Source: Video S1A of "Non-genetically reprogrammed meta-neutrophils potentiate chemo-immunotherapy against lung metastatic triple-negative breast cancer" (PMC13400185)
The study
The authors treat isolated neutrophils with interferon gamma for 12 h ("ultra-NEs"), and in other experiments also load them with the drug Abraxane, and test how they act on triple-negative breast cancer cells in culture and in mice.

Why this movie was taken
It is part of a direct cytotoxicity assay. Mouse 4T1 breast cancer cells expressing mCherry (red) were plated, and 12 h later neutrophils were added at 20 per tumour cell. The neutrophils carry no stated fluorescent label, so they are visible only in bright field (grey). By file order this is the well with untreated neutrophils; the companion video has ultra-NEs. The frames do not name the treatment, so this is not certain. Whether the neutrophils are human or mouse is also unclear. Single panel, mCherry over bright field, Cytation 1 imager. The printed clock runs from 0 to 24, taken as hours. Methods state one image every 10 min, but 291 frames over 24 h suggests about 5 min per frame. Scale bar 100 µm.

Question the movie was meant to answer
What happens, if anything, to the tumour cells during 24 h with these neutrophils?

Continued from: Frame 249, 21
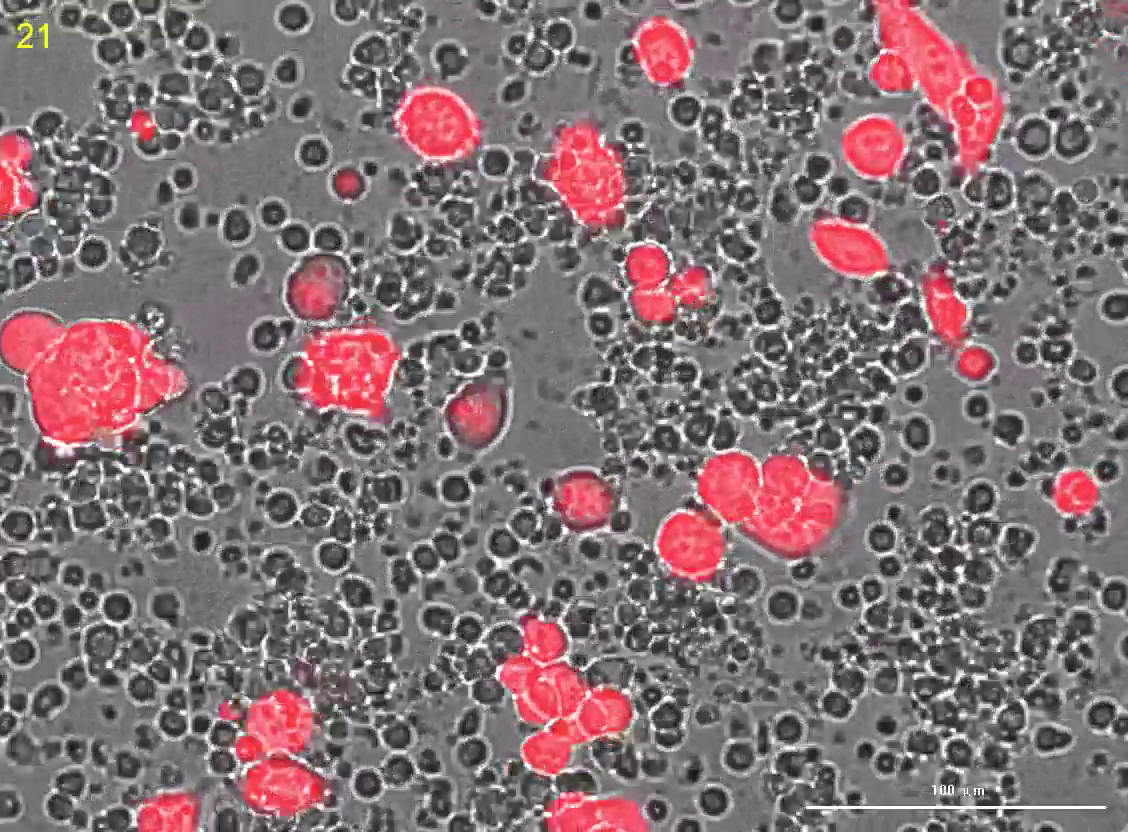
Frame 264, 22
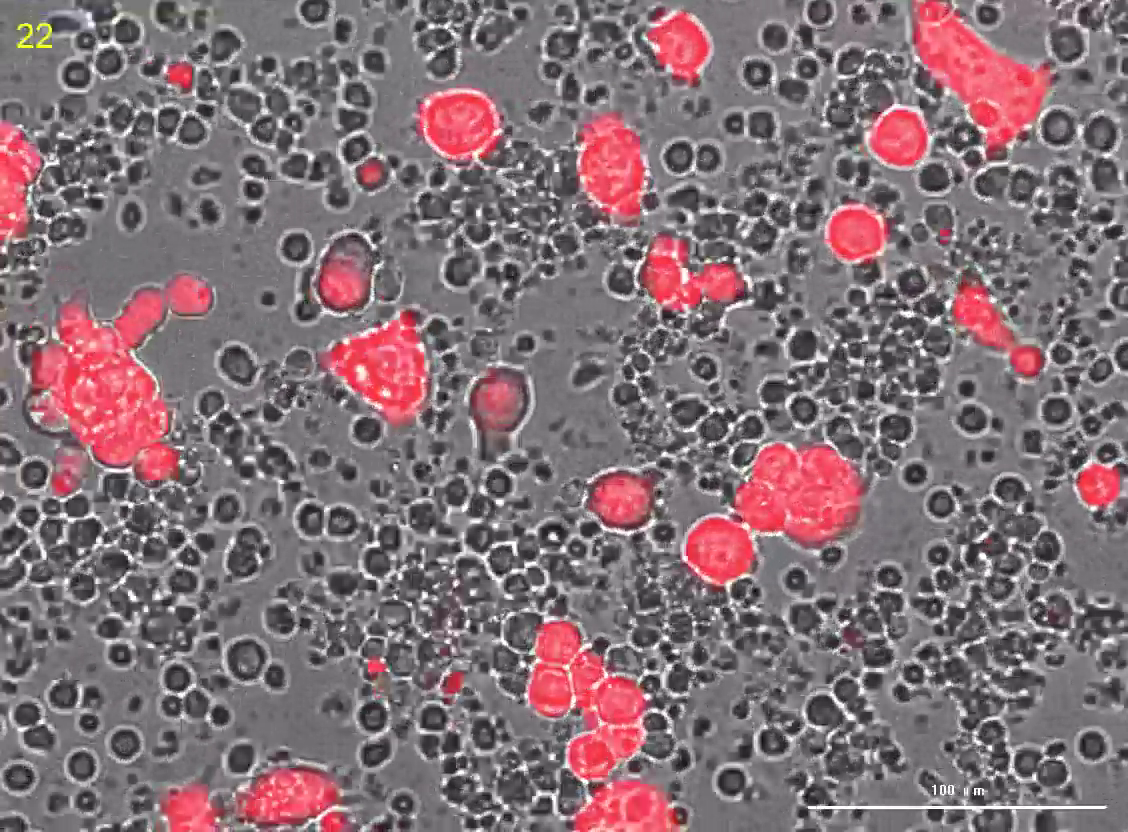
The lower-left tumour cell now appears to lyse, replacing my earlier reading that its partial loss had spared the ball. It stays compact and mCherry-filled for the first part of the interval, then within about 15 minutes shrinks to a remnant, leaving small bright fragments and faint patches among clustered, granular neutrophils. Membrane rupture fits best; detachment of the main body is possible. The neutrophils were already beside it, but whether they killed it or are clearing a cell injured earlier remains unresolved. The adjacent oval cell stays intact.

The large mass changes from broad lobes to a ragged core with a beaded arm, while some side lobes turn pale. Strong cortical contraction probably drives this, and local leakage is now more plausible.

Other tumour cells still show working adhesion: the angular cell near the mass becomes a triangle, and the upper-right spindle broadens into a sheet. The former teardrop rounds fully, keeping its mCherry.

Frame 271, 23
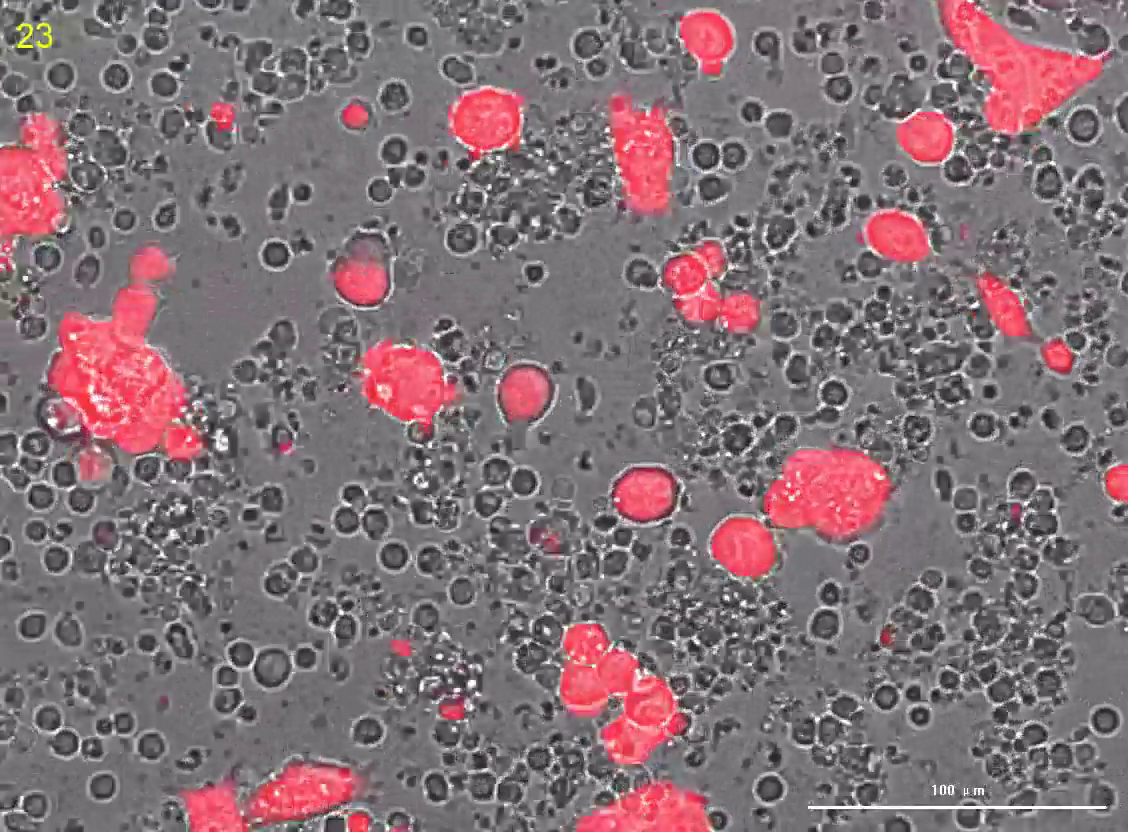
The tumour cells still swing between spreading and contraction, and none clearly lyses in this interval. The triangular cell near the large mass loses its corners within about 15 minutes, passes through a ragged outline and ends as a knobbly, mCherry-filled body, so its renewed adhesion was brief. The isolated round cell below the upper-right sheet instead becomes a pointed oval, probably re-spreading, as the sheet itself extends. The separate lobes of the central-right mass merge into a flatter whole, and the large mass gathers in most of its left-hand lobes while keeping its arm, which weakens the leakage reading for its core; its pale lobes remain.

The lower-left remnant does not refill, supporting lysis; its fragments sit beside granular clumps. Granular, shrunken bodies now stand out in many neutrophil groups. The patch beside the bottom cluster had looked granular for about two hours, and a focus change late in this interval brightens such bodies and fades intact round cells, so a sudden collapse is not shown. Gradual neutrophil apoptosis or degranulation is likely, but no death marker tests this.

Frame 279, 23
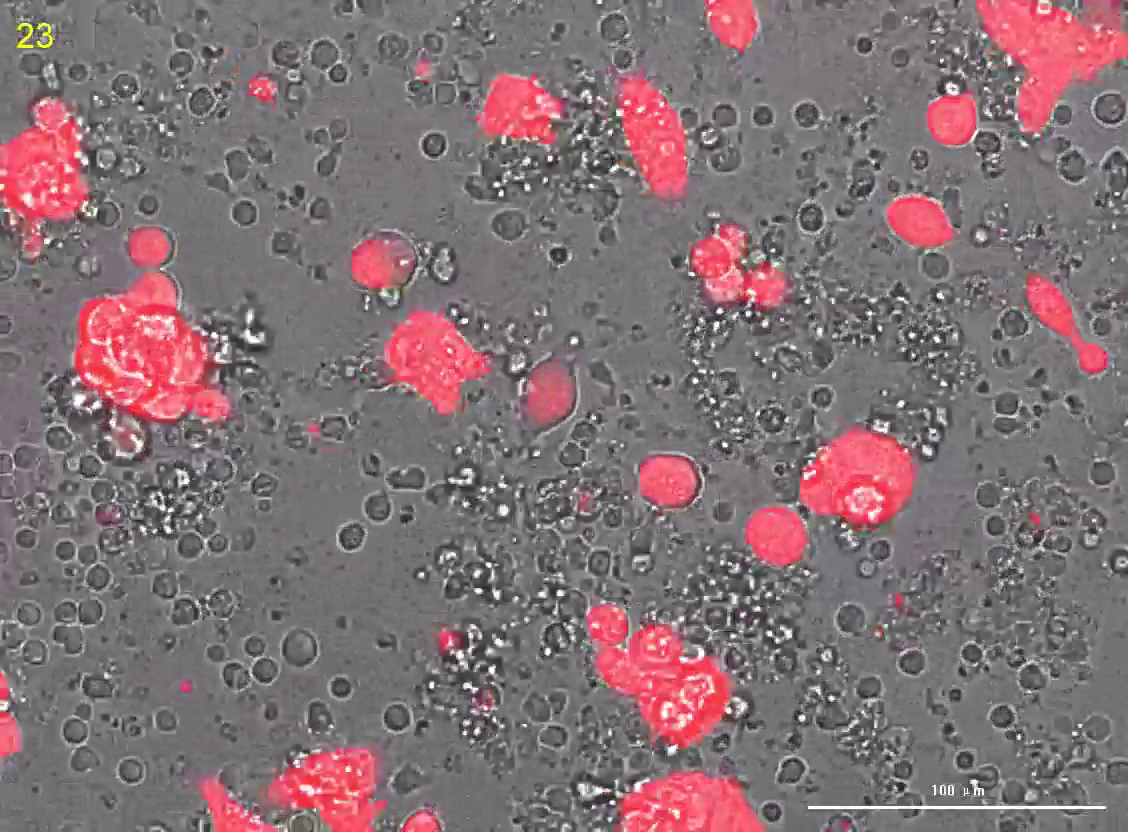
The tumour cells are regaining grip at several sites while others tighten into balls. The knobbly former triangle grows corners again, so its loss of adhesion was not final, and the round cell above the upper-centre neutrophil clump flattens into an angular one. The right-hand spindle and the small round body below it become joined by a neck.

The large mass instead compacts into a rosette of bulging, mCherry-filled lobes, and its arm rounds into two smooth balls, one at its base. This points to cortical contraction with membranes still sealed, further weakening the leakage reading. The bottom cluster also draws together.

The dim round cell beside the former triangle becomes pointed within minutes and fades while its neighbours stay bright; thinning or slow leakage could explain this.

Granular, shrunken bodies become visible in more neutrophil groups, consistent with neutrophil death. The continuing focus shift also makes these bodies glint and intact round cells fade, so how far death has spread cannot be judged from this change alone.

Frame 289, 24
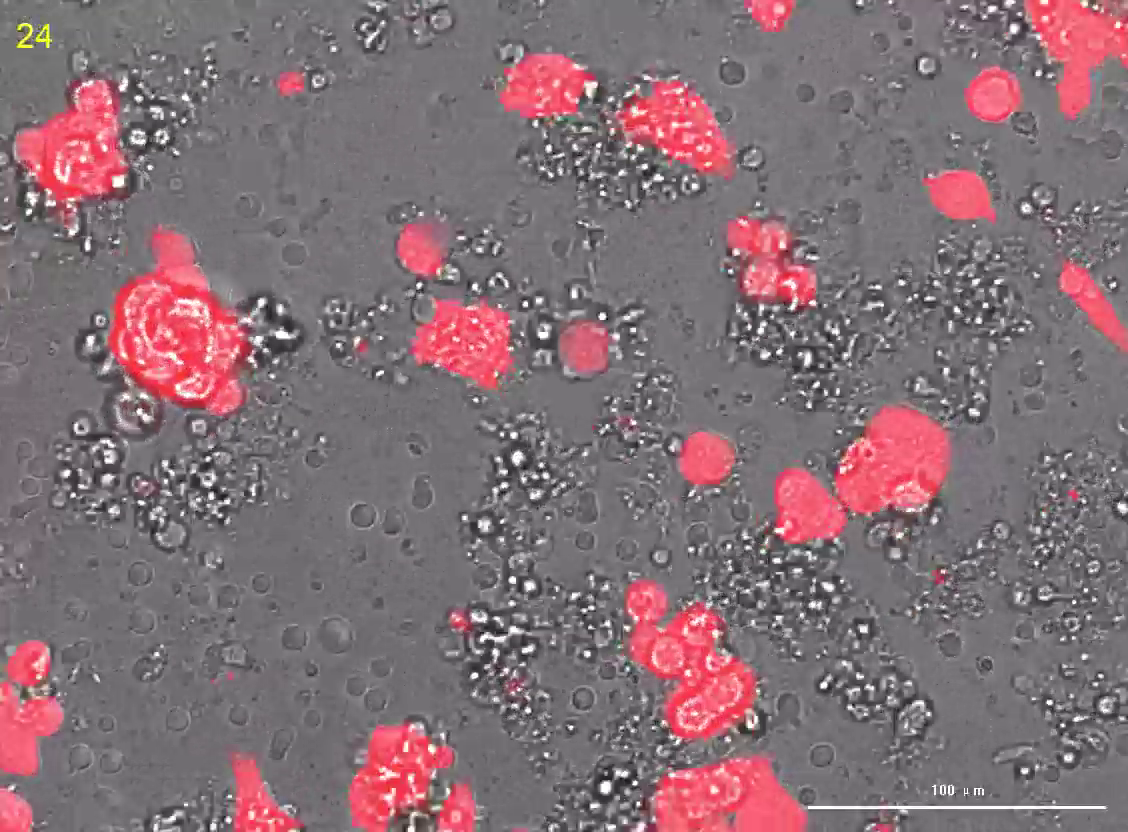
The tumour cells reach clock 24 still able to grip and reshape, among granular clumps of neutrophils. The former triangle keeps its corners. The oval cell near the right edge of the field grows pointed tips, and the round cell beside the central-right mass turns angular only in the last few minutes, as it re-spreads or begins to divide. By contrast, the spread cell near the bottom left contracts within about 20 minutes into a knobbly, mCherry-filled body.

On the large mass, the outer arm ball merges with the one at its base, so the arm was retracting rather than breaking off. The dim cell rounds again without losing further visible signal, so slow leakage gains no support.

Granular neutrophil groups draw into tighter patches, especially below the four-lobed cluster, consistent with clumping of dying cells. The fading of round cells elsewhere mainly follows the focus shift, so their loss is not established. Tumour lysis remains local, though no tumour-only control is shown.

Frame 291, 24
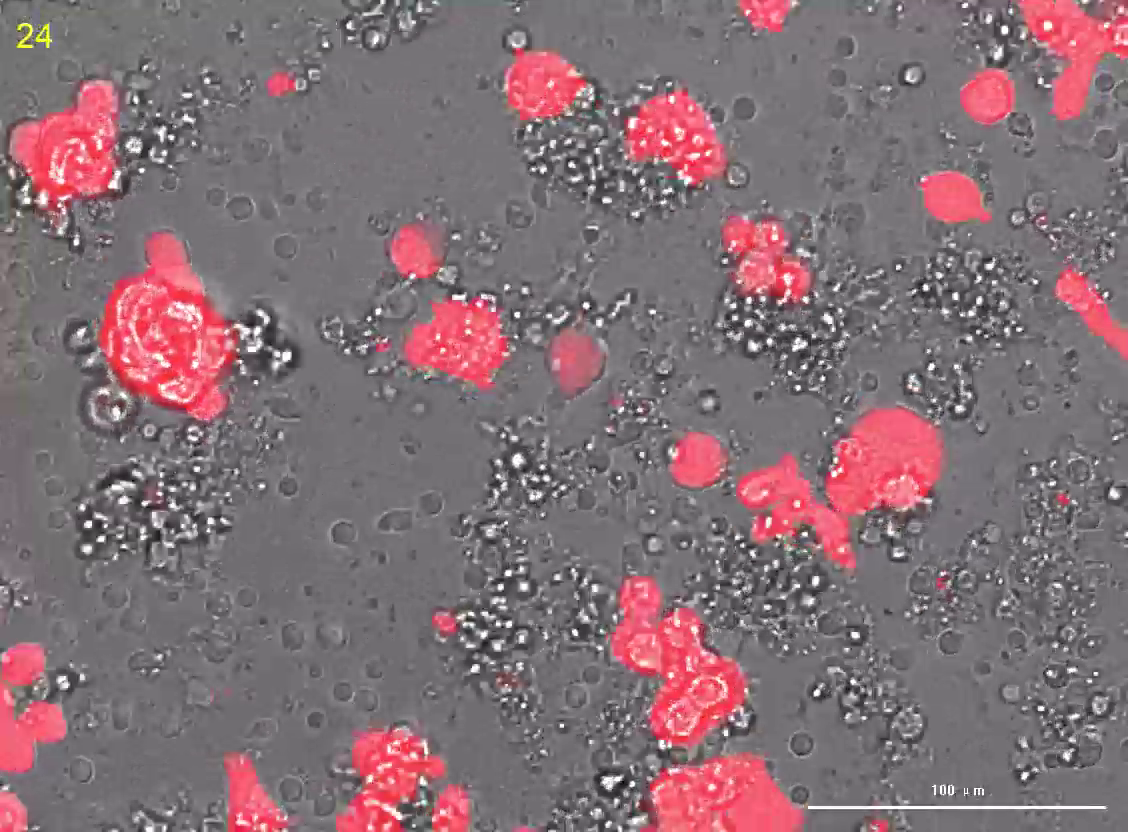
One tumour cell now cleaves abruptly. The cell beside the central-right mass splits within about five minutes into three lobes joined at a centre, then grows ragged, pointed edges. It had stayed mostly rounded for hours, and may be the cell that split and regathered near clock 6. A three-way division fits: in other cancer cells, failed cytokinesis makes polyploid cells that later divide multipolarly (PMC6721694). Fragmentation or violent blebbing is still possible. Its lobes keep their mCherry, so gross rupture is not shown. The angular shape just before was more likely the start of this split than re-spreading.

The dim cell becomes pointed and paler again, as it did reversibly before, while the oval cell near the right edge draws in one tip.

The neutrophil group below the large mass packs into a tight clump in the last minutes. Surviving neutrophils may be pulling it together, or sticky debris may be aggregating, so not all need be dead.

Over 24 hours the tumour cells repeatedly rounded, divided and recovered, with convincing lysis only locally; without a tumour-only control, its cause stays open.

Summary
The 4T1 tumour cells and presumed neutrophils share space for 24 h, and contact only occasionally precedes tumour-cell loss. At clock 0 the neutrophils form a near-continuous layer of mostly round cells around largely spread, mCherry-filled tumour cells. From clock 1-2 the neutrophils gather into mobile swarms, which dissolve and re-form until about clock 12, then shrink by 13-14, when a focus change also hides them. Local, short-lived attractants probably drive this. Most tumour cells covered by swarms re-emerge intact.

The tumour cells repeatedly round, bleb, detach and re-spread, using cortical contraction and adhesion. Several probably divide: one near clock 3, whose daughters spread and part, and others near 6, 15, 16 and 17. Many later daughters stay round or rejoin, and at 24 one cell splits three ways. One lower-left tumour cell loses a piece near clock 19, then shrinks to a remnant at 21-22, the most convincing lysis. Granular neutrophil patches are present by about clock 20 and are conspicuous from 23, while most tumour cells still retain mCherry at 24.

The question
The movie answers this partly. Most visible tumour cells keep their mCherry, which fills 10-13% of the field throughout, and several still divide or change shape late, so widespread lysis is not seen. They are not unaffected: near-round cells rise gradually from about one in six at clock 2-8 to one in three from about 12. Lysis is convincing only at lower left, between clock 19 and 22, with fragments beside neutrophils; other candidates recovered or proved to be divisions.

The frames cannot show whether neutrophils caused the rounding or lysis, because no tumour-only well is included. Field drift prevents reliable survival counts, retained mCherry does not exclude early apoptosis, and treatment identity is inferred. In the companion well, presumably ultra-NEs, small mCherry-positive fragments roughly double and tumour cells pile into round heaps, but mCherry area also holds steady. That well starts with about twice the tumour-cell area, so the two are not matched.

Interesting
1. The neutrophils swarm reversibly, often without lasting tumour damage (clock 2-13). In other systems LTB4 relays swarming (PMC10777075), and neutrophils may then desensitise. I am fairly sure of the clustering, less of the mechanism. Tracking labelled neutrophils with LTB4-receptor blockade, and measuring LTB4, would test it.

2. The tumour cells divide but often fail to spread afterwards (clock 15-24), forming lobed clusters that retain mCherry; one pair of daughters appears to rejoin. Neutrophil cathepsin G loosens MCF-7 breast cancer cells from their substrate and makes them aggregate through E-cadherin (PMC3996324), so a protease could act here, but nutrient depletion, culture stress or inherent aneuploidy could too. The shapes are clear; the cause is not. Tumour-only wells, cathepsin G inhibitors, fresh medium, and nuclear and caspase reporters would separate these.

3. The neutrophils form granular clumps (clock 20-24). Apoptosis is likely, but degranulation, extracellular traps or aggregation by surviving neutrophils could contribute, and a late focus shift makes the change look more sudden and widespread than it is. I am moderately confident of some death. Annexin V, a membrane-impermeant DNA dye and citrullinated histone staining at fixed focus, with DNase treatment and neutrophil-only wells, would distinguish these and show whether tumour cells hasten it.

